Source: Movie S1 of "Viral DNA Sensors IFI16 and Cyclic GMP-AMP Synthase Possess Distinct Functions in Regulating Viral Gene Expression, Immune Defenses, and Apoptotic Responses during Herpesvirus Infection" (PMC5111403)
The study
The authors use live imaging, optogenetics, proteomics and CRISPR knockouts in primary human foreskin fibroblasts (HFFs) to study how IFI16, a DNA-binding protein, and cGAS respond to the herpesviruses HSV-1 and HCMV.

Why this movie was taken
To follow tagged IFI16 in single living cells during infection. The file joins several clips, separated by title cards. Clip 1A: HFFs stably expressing IFI16-eGFP, infected with HSV-1::bfp-nls (MOI 10; the virus carries a nuclear blue fluorescent protein that marks infected nuclei), 0–6 h post infection, 2 min per frame. Later clips probably show HFFs with IFI16-FusionRed (red) infected with HCMV::gfp, wild type or lacking the viral protein pUL83 (MOI 3; GFP is carried by the virus); their order and timing are not known here, so follow the title cards. The last frame shows a red signal, with a 10 µm scale bar. In uninfected cells IFI16 is diffuse in the nucleoplasm and present in nucleoli. Spinning-disc confocal.

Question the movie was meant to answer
Does the distribution or brightness of IFI16 in the nucleus change during infection, when and where, and does this differ between viruses?

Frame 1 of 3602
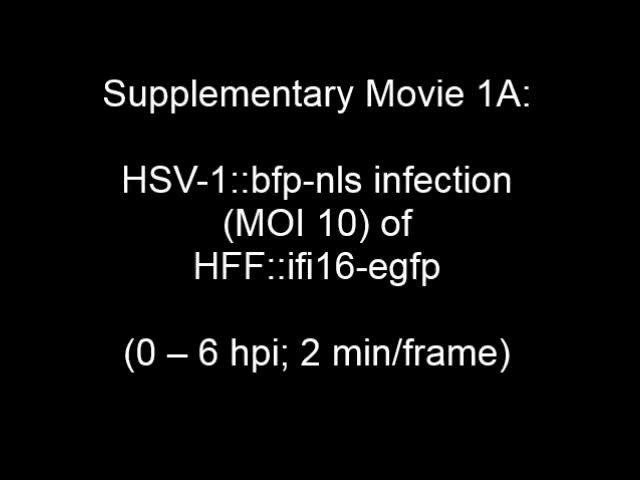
Primary human fibroblasts guard their nuclei with IFI16, a protein whose two HIN domains grip double-stranded DNA largely regardless of sequence and whose pyrin domain lets bound copies assemble with one another. In an uninfected fibroblast, IFI16 is spread through the nucleoplasm and present in nucleoli, although the nucleus is full of host DNA. Work elsewhere suggests that chromatin packing limits its assembly there, whereas long stretches of exposed DNA favour it.

HSV-1 supplies such DNA: its capsids dock at nuclear pores and inject linear genomes that arrive largely free of histones. IFI16 can then help restrict viral transcription and promote interferon signalling, while the virus counters with early proteins such as ICP0, a ubiquitin ligase linked in other studies to IFI16 loss. At an MOI of 10, nearly every cell should receive several genomes, and BFP-NLS will report nuclei where the virus is expressing its genes.

The experiment asks whether IFI16-eGFP gathers at particular nuclear sites, disperses or dims, and when. This opening frame is only the title card for clip 1A, announcing 0–6 h of infection at 2 min per frame, so no cell is visible and the starting distribution of IFI16 remains to be seen.

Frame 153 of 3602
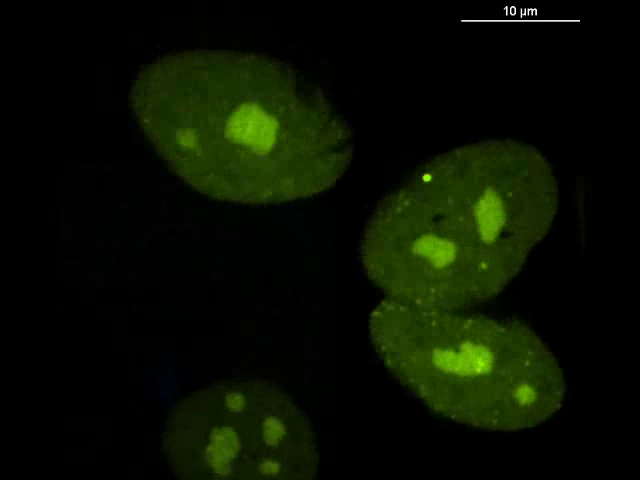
IFI16 in these living fibroblasts is still mostly in the resting arrangement known from uninfected cells: thin through the nucleoplasm and concentrated in the nucleoli. Nucleolar enrichment probably reflects binding to rDNA, RNA or resident proteins, leaving a mobile nucleoplasmic pool that can be recruited elsewhere.

In the two touching nuclei, IFI16 also forms small puncta, many near the nuclear edge. HSV-1 genomes enter there through the pores, so these may be IFI16 copies assembling on newly arrived viral DNA. The other two nuclei show few or none, as expected if genomes arrive at different times in each cell. One larger round focus, well under 1 µm across, could instead be a pre-existing nuclear body or an aggregate of the tagged protein. Without an earlier view of these cells, the onset of any punctum is unknown.

No nucleus shows clear BFP-NLS, so viral expression has not yet produced detectable reporter. That fits an early stage but does not rule out genome entry.

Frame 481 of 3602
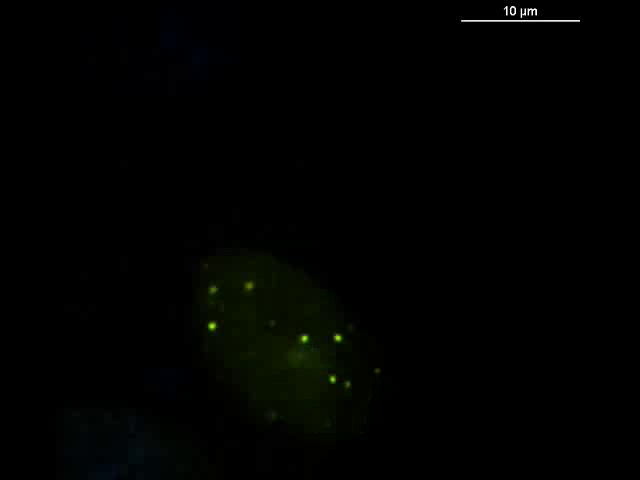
IFI16 drains from whole nuclei just as it assembles into foci. The best-tracked fibroblast kept its nucleoplasmic and nucleolar IFI16 steady, with only faint specks, until shortly before the end. More than ten foci, about 0.5 µm wide, then appeared along its rim and inside while its nucleoli and nucleoplasm faded together; total nuclear IFI16 halved in about a quarter of an hour if playback is even. The foci stayed bright as the pool fell, so IFI16 on viral DNA may be briefly shielded, but they hold only a few per cent of the starting signal. Degradation is therefore likelier than recruitment alone, and ICP0 promotes IFI16 degradation in other work (PMC6650555).

The neighbouring nucleus went through this first. Its early foci, including the large one, vanished, which argues against a stable aggregate; a row of rim puncta then formed as its nucleoplasm dimmed, and almost nothing was left. A third nucleus with rim puncta also dimmed, and faint BFP-NLS later appeared around its likely later position. That suggests, but does not prove, rim assembly, then IFI16 loss, then detectable viral reporter.

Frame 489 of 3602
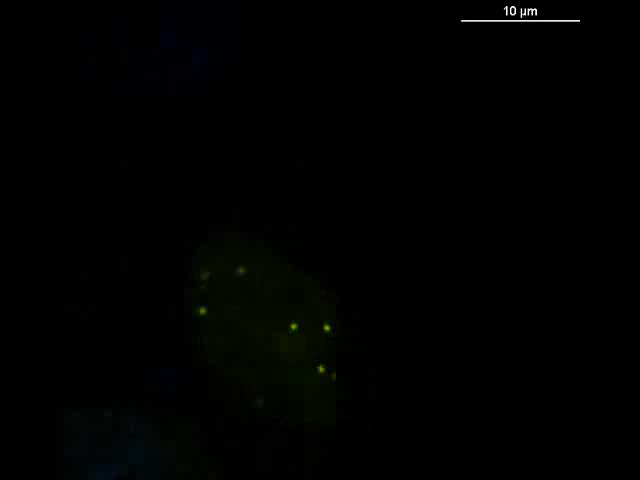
IFI16 is now fading in the foci as well as in the surrounding nucleoplasm. About seven of the earlier puncta remain, nearly all weaker, and a few of the faintest can no longer be resolved. This weakens my earlier idea that assembled IFI16 is protected from loss. Either turnover reaches the foci too, or IFI16 in them exchanges with a shrinking free pool and is no longer replenished. The interval is short, so a small focus shift could also contribute.

The surviving foci kept their spacing while the nucleus shifted by roughly 1 µm. IFI16 is therefore held at these sites rather than drifting as free aggregates, as expected if it sits on viral genomes anchored in the nuclear interior, although a nuclear body would behave the same way. The nucleoplasm still holds a trace of IFI16, with a slightly denser patch that may be a residual nucleolus. This nucleus shows no clear BFP-NLS, whereas the neighbouring cell's faint signal persists.

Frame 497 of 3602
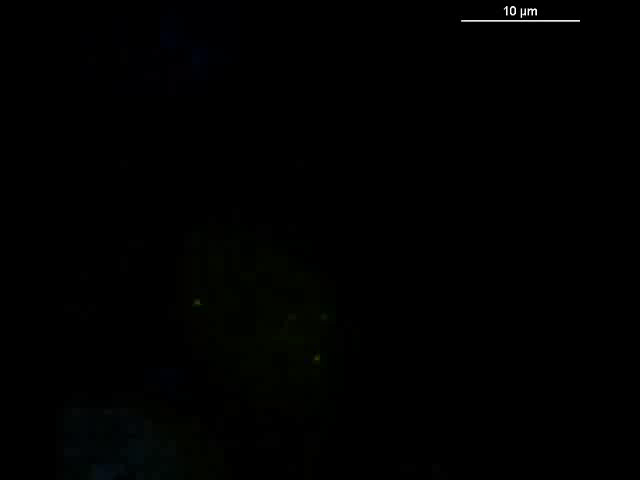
IFI16 is still being cleared from this nucleus, and its remaining assemblies are disappearing site by site. Of about seven foci, two stay distinct, one at each side of the nuclear rim, while a second rim focus and an interior one are barely detectable and those near the upper end are gone. The nucleoplasm has dimmed too, and no new puncta or nucleolar enrichment appear, so IFI16 from the lost foci is not visibly regrouping elsewhere.

This parallel decline further weakens the idea that assembled IFI16 is shielded. Cooperative assembly needs enough free protein, so foci may dissolve as the pool runs down; alternatively, ICP0-driven turnover may act at the foci directly. Some foci may have left the focal plane, but that would not readily dim the whole nucleus.

The survivors again moved together by just under 1 µm, so they remain anchored. This nucleus still lacks clear BFP-NLS, so here IFI16 loss precedes detectable reporter, perhaps because BFP needs time to accumulate and mature.

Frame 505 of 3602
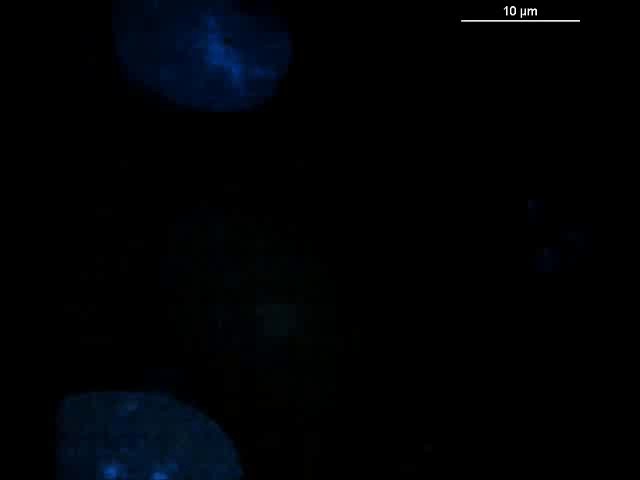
HSV-1 gene expression is now plain in two neighbouring fibroblasts, while the tracked nucleus has lost its last visible IFI16 foci. BFP-NLS outlines both neighbours and is densest in a branched interior region of one and compact spots in the other. These are probably nucleoli, since basic NLS sequences can bind nucleolar RNA, so they need not be viral replication compartments.

The reporter's sudden rise is partly a video-encoding effect, because frame 497 showed only coarse fragments of these nuclei. I probably understated their expression when I called it faint.

In the tracked nucleus, both rim foci are gone and the nucleoplasm is barely visible. A weak interior patch remains, probably a nucleolus holding residual IFI16, early BFP-NLS or both. Loss of even the brightest foci fits dissolution or degradation of the assemblies, although the same encoding refresh makes the exact timing unreliable. Neither strongly BFP-positive neighbour shows distinct IFI16 puncta, consistent with IFI16 being low once reporter is abundant, without proving cause.

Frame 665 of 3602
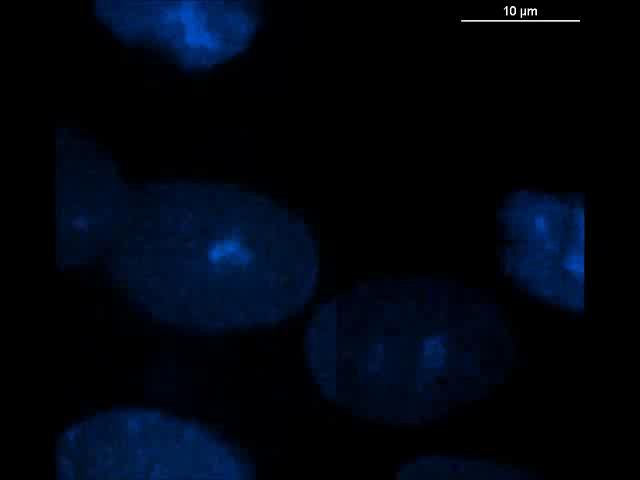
HSV-1 is now expressing its genes in every nucleus in view, and none shows clear IFI16 puncta or a visible IFI16 pool. The tracked fibroblast stayed dim for most of the interval, then appeared with plain BFP-NLS, brightest in an irregular patch near where the weak interior patch lay. This favours a nucleolus binding BFP-NLS, and part of the earlier patch was probably early reporter. In this cell, IFI16 loss came before clear reporter, consistent with early viral proteins clearing the sensor while BFP was still accumulating, though the order does not prove cause.

Reporter levels differ between neighbours despite the high MOI, probably reflecting how many genomes each received and when expression began.

The abrupt appearance of BFP-NLS cannot time viral expression: video encoding probably hid gradual change, and several nuclei shifted by micrometres at the same jump. Nothing visibly changes afterwards, but the view was just as still before that jump, when change was clearly being hidden, so this stillness is not evidence of a plateau in expression.

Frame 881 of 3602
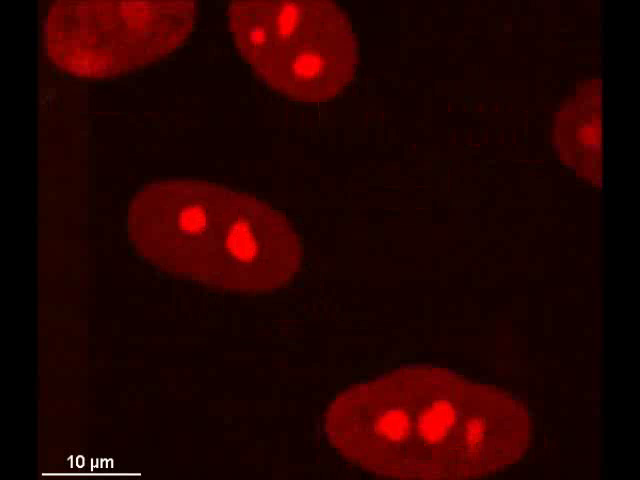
IFI16-FusionRed is still in its resting arrangement as a second infection begins: the title card announces wild-type HCMV, followed over 0–16 h at 4 min per frame. The sensor fills the nucleoplasm and is strongly concentrated in two or three nucleoli in the clearest cells. These nucleoli stay recognisable between views, and no distinct rim puncta like those in the HSV-1 clip appear. One nucleus is mottled, with weak nucleolar enrichment in both views, so it probably reflects cell-to-cell variation rather than a response seen starting here.

No nucleus shows clear viral GFP. HCMV genomes may not yet have arrived, or the tegument protein pUL83 may be limiting assembly; in other work it binds IFI16's pyrin domain and blocks oligomerisation. Small assemblies could also go unresolved.

The nuclei shift by about 10 µm or more in different directions, so fibroblasts are migrating, perhaps with added stage drift. Tag and display differences prevent direct brightness comparison with clip 1A.

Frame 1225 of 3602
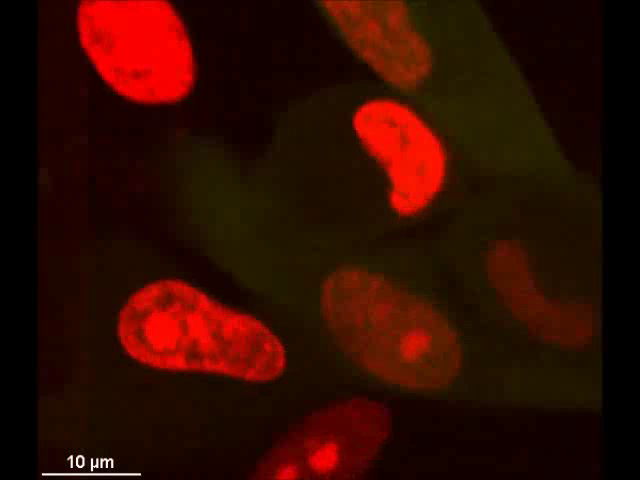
HCMV genes are now being expressed while IFI16 stays in the nucleus. Viral GFP spreads diffusely through several fibroblasts, so genomes have probably reached those nuclei and are being transcribed. Unlike in the HSV-1 clip, reporter and sensor coexist: the fibroblast that began with two nucleoli can be followed from before visible GFP to a clearly GFP-positive state, and its nucleoplasmic IFI16 ends close to its starting level. HCMV therefore does not quickly clear the sensor here, perhaps because it holds IFI16 in check by other means such as pUL83.

Midway, that nucleus became grainy and its nucleoli faded; it then blurred, shrank and dimmed as the cell changed shape, before both nucleoli returned. Recovery of the whole pattern favours a change of focal plane over loss and resynthesis. IFI16 forms no row of rim puncta in it. Isolated rim spots appear in other nuclei, one of which leaves view, so they are not a sustained assembly.

Some other nuclei now look far brighter or more mottled, and a bent nucleus in a GFP-positive area is dim. Because many cells moved in or out, this probably reflects differing expression, focal height or cell state, and does not establish induction or loss.

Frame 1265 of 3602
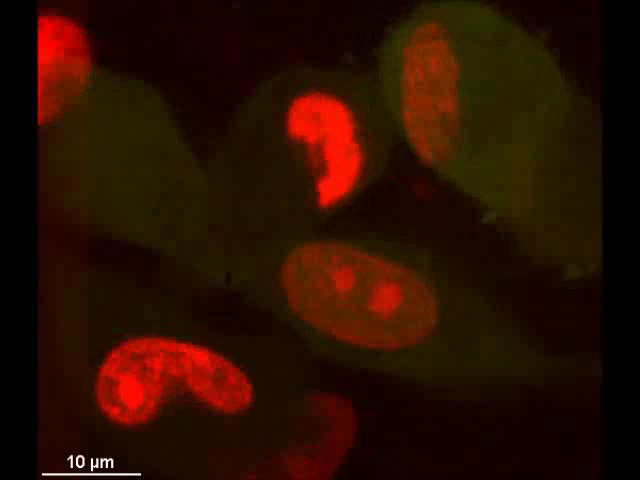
IFI16 remains nuclear and mostly diffuse while infected fibroblasts change shape around it. The central GFP-positive cell keeps its nucleoplasmic pool at a steady level while its GFP rises, and shows IFI16 in two nucleoli. The second strengthened unevenly from a faint patch as the nucleus turned; this cell had shown two nucleoli shortly before, so the change reflects focal height, not new recruitment. No rim puncta form there, still consistent with pUL83 limiting assembly but not a test of it.

The brightest GFP-positive fibroblast abruptly pulls in from an elongated to a rounded outline, and its nucleus swings upright without losing IFI16. Its rear adhesions probably released; HCMV can also cause early contraction.

Two other nuclei bend, one becoming deeply notched, which suggests cytoskeletal pressure. Late HCMV assembly compartments can indent nuclei, but this is probably too early. The notched nucleus is too saturated to reveal puncta. The dim bent nucleus disappears beside the contracting cell, probably by moving out of focus, so this is weak evidence for IFI16 loss.

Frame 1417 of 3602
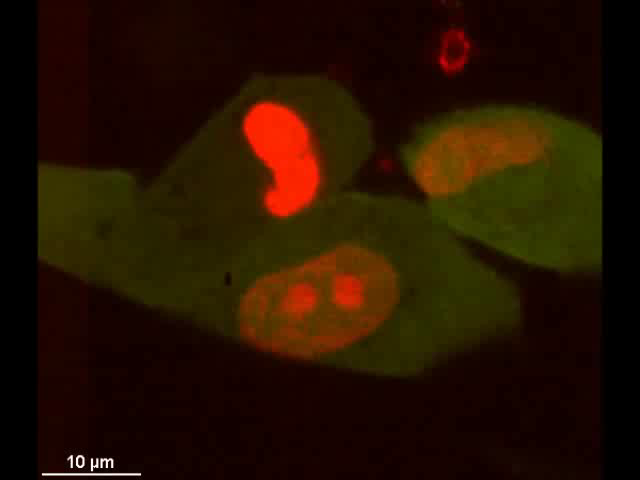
HCMV expression builds in these fibroblasts while IFI16 keeps its resting arrangement. Viral GFP strengthens in the central cell, yet IFI16 stays in its nucleoplasm and in the same two nucleoli, with no lasting rim puncta. This longer view makes rapid, HSV-1-like clearance less likely here and remains consistent with, but does not test, pUL83 blocking assembly.

The contracting neighbour rounded further, with fine surface projections, then spread out again. Its nucleus stayed intact and kept diffuse IFI16, which argues against mitosis or death. Loss and rebuilding of adhesions probably explains this, as in the transient early rounding described for HCMV, though the GFP rise partly reflects cell thickness.

A GFP-excluding round body about 4 µm wide, probably a vacuole, pressed a notch into the central nucleus and then disappeared. The nucleus regained its smooth outline, so it yields elastically to cytoplasmic pressure. Not all nuclear notches need a cytoskeletal cause, as I had suggested. The brightest nucleus stays bent and too saturated to reveal puncta.

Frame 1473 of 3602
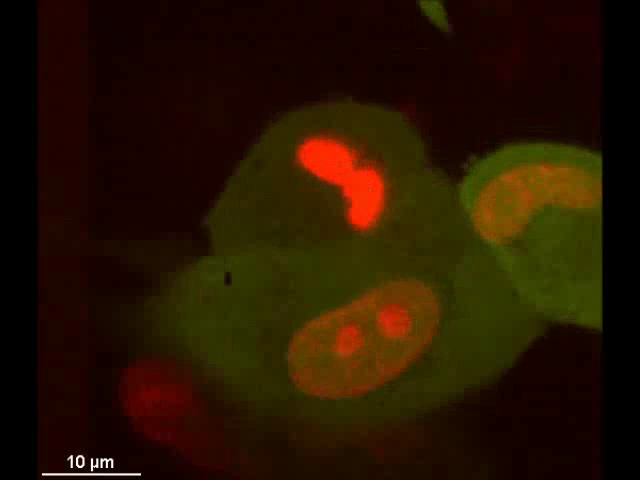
IFI16 keeps its resting arrangement while the infected fibroblasts pull in and reshape. In the central cell, both nucleoli stay enriched through a nuclear rotation of tens of degrees and partial return, and no lasting rim puncta form. The nucleoli weakened briefly mid-turn and then recovered, which fits a focal change rather than IFI16 leaving them. This prolongs the contrast with HSV-1 but still cannot separate pUL83 inhibition from a lack of detectable assembly.

A long extension from the two overlapping cells tapered, then withdrew into a rounded edge. This probably reflects rear adhesions releasing under actomyosin tension.

The brightest nucleus broadened, narrowed to a blurred-ended sliver and reopened as two lobes, probably tilting and folding as its cell moved; this says little about IFI16 amount. The cell that had rounded and respread now has a crescent nucleus curved around GFP-filled cytoplasm, perhaps shaped by the centrosome–Golgi region; an early viral assembly compartment cannot be identified here. Its IFI16 remains grainy and nuclear.

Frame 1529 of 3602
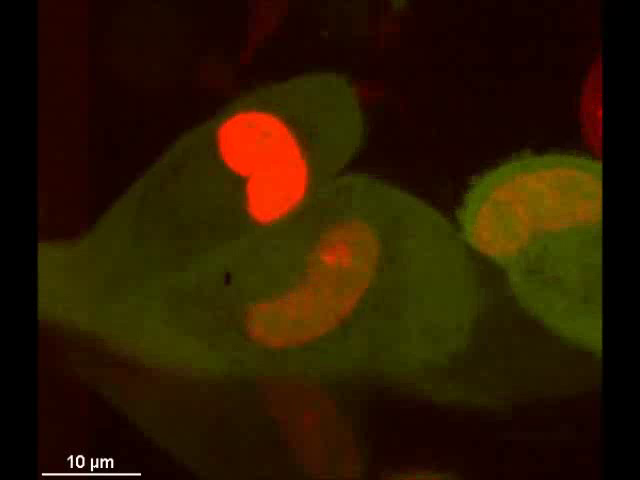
The two overlapping infected fibroblasts re-extend toward the side where they had withdrawn, forming a shared taper that probably reflects new adhesions and renewed traction. The retraction in my last note was therefore temporary.

As the central cell elongates, its nucleus bends from an oval into a bean, its hollow facing GFP-filled cytoplasm, much like the neighbour's persistent crescent nucleus. Cytoskeletal or centrosome–Golgi pressure could do this; without a marker, a forming HCMV assembly compartment is only a possibility.

IFI16 in that nucleus's two nucleoli diverges during the bend: one breaks up and fades almost completely, while the other stays enriched but becomes irregular. Tilt out of focus is likeliest, since these nucleoli weakened and recovered before, but local nucleolar loss is possible. IFI16 persists in the nucleoplasm without clear rim puncta, so there is still no HSV-1-like clearance.

The brightest nucleus fills in between its lobes, first as a blurred patch, then as one notched body. This supports tilting or folding rather than fragmentation.

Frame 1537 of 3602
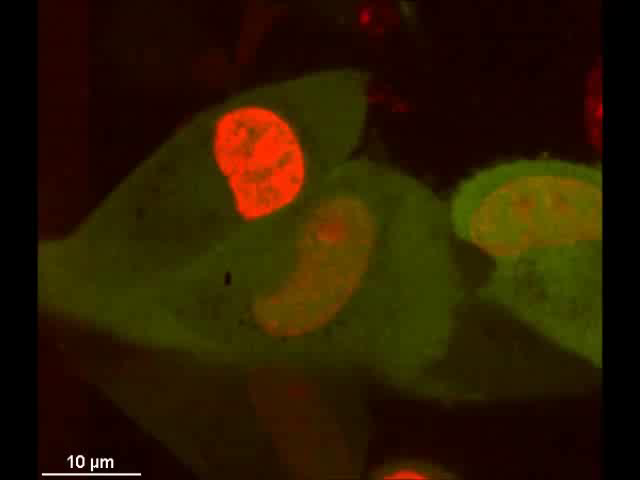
IFI16 shows no new assembly here. The brightest nucleus, until now too saturated to read, reveals IFI16-poor patches and channels through an otherwise dense pool, with no discrete puncta. The channels could be envelope folds left as its deep notch opens, or chromatin or nucleoli that exclude IFI16; since they appear abruptly and persist, a new optical plane is likelier than rapid redistribution.

The other cells support that. The central nucleus's remaining enriched nucleolus dims and blurs, while the crescent nucleus next door gains two nucleolus-like IFI16 patches, and small GFP-excluding granules sharpen in the cytoplasm. Opposite changes in neighbours favour tilt or refocusing, and strengthen that reading of the earlier nucleolar fading, though real loss in the central cell is not excluded. IFI16 remains in its nucleoplasm.

The central cell draws in its leading side by 2–3 µm, opening a gap from its neighbour, and the upper cell's edge sharpens to a corner, probably as adhesions turn over.

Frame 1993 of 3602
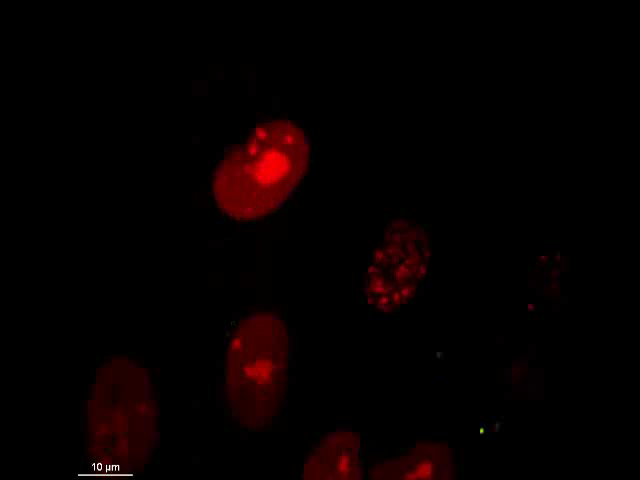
IFI16 now assembles into rim puncta in HCMV infection when the virus lacks pUL83, as a third clip begins (0–16 h, 4 min per frame). In the uppermost nucleus, IFI16 starts diffuse and nucleolar, then forms a growing row of puncta along one side of the rim, with others inside. Later its nucleoplasm and nucleolus both brighten, total nuclear signal more than doubles, and most puncta fade into that brighter background, leaving a few beside a shallow notch. Release from the puncta cannot supply so much IFI16; new synthesis, rounding of the nucleus or refocusing could.

A second nucleus quickly gains two or three bright foci on one side of its rim, then loses them while keeping nucleoplasmic and nucleolar IFI16. One-sided rim assembly fits incoming genomes, as with HSV-1 in other work (PMC6650555). Its absence from the wild-type cells I followed supports pUL83 acting as a brake, though few cells were compared and no DNA is labelled.

A neighbour goes from a few nucleolus-like patches to many coarse clumps with IFI16-poor gaps; this may be extensive assembly or chromatin change in a stressed cell. A third cell keeps one nucleolus and one small spot throughout, so response differs between cells. Diffuse GFP is not yet visible, so IFI16 assembly precedes detectable reporter.

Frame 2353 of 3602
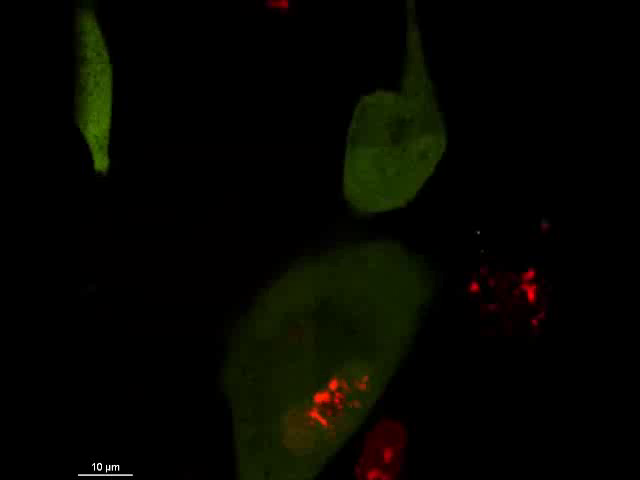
IFI16 shifts from nucleolar and diffuse pools into growing assemblies as the pUL83-lacking virus begins detectable expression. In the uppermost nucleus, foci beside the notch persist and swell to roughly 2–3 µm; the nucleolus then breaks into clumps, new foci form and the nucleoplasm becomes patchy. Total nuclear IFI16 stays nearly level through the start of this change, which supports recruitment from existing pools, perhaps onto viral DNA, with clustering or fusion enlarging the foci, though nucleolar stress could contribute.

Viral GFP appears in this cell after the foci enlarge and keeps rising, so IFI16 assembly does not prevent reporter expression. As GFP rises, the foci shrink to an irregular cluster, the nucleus's other end becomes dim and diffuse, and total IFI16 falls by more than half. Both pools shrink together, so this is net loss or tilt out of focus, not further recruitment. IFI16 is therefore not simply stable without pUL83.

Another nucleus moves from one strong nucleolus to coarse clumps throughout before leaving view, so widespread clumping can develop from the resting state. Two other GFP-positive cells show no clear IFI16, but without their earlier nuclei this cannot be called clearance.

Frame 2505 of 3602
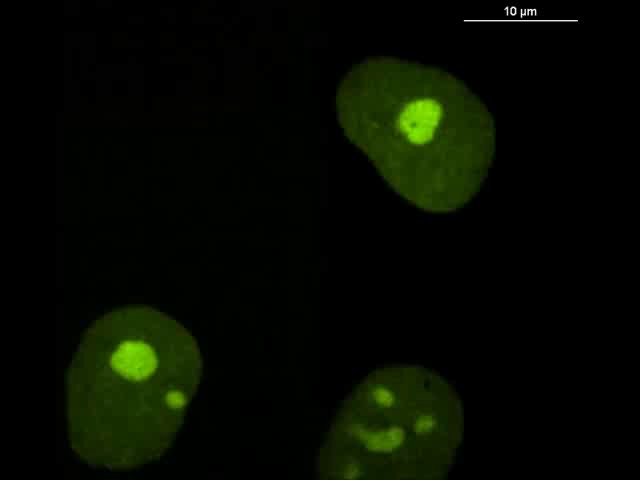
IFI16-eGFP is at rest in a mock-infected control followed over 0–9 h at 3 min per frame, so the GFP signal now reports the sensor itself and not HCMV expression. In all three nuclei IFI16 is spread evenly and thinly through the nucleoplasm and strongly enriched in one to four nucleoli. The largest, nearly 4 µm across, has tiny IFI16-poor holes, perhaps nucleolar cavities or subcompartments the protein does not enter. Nucleolar number and shape vary between cells, probably because nucleoli fuse to different extents.

No nucleus has a row of rim puncta or coarse clumps. One round body lies against a nuclear edge, but its width of nearly 2 µm suggests a small nucleolus touching the envelope, and one nucleus has only a faint speck. Because the tag matches the HSV-1 clip, this supports infection as the cause of those puncta and argues against spontaneous aggregation. It controls less directly for IFI16-FusionRed clumping, and whether this pattern lasts remains to be seen.

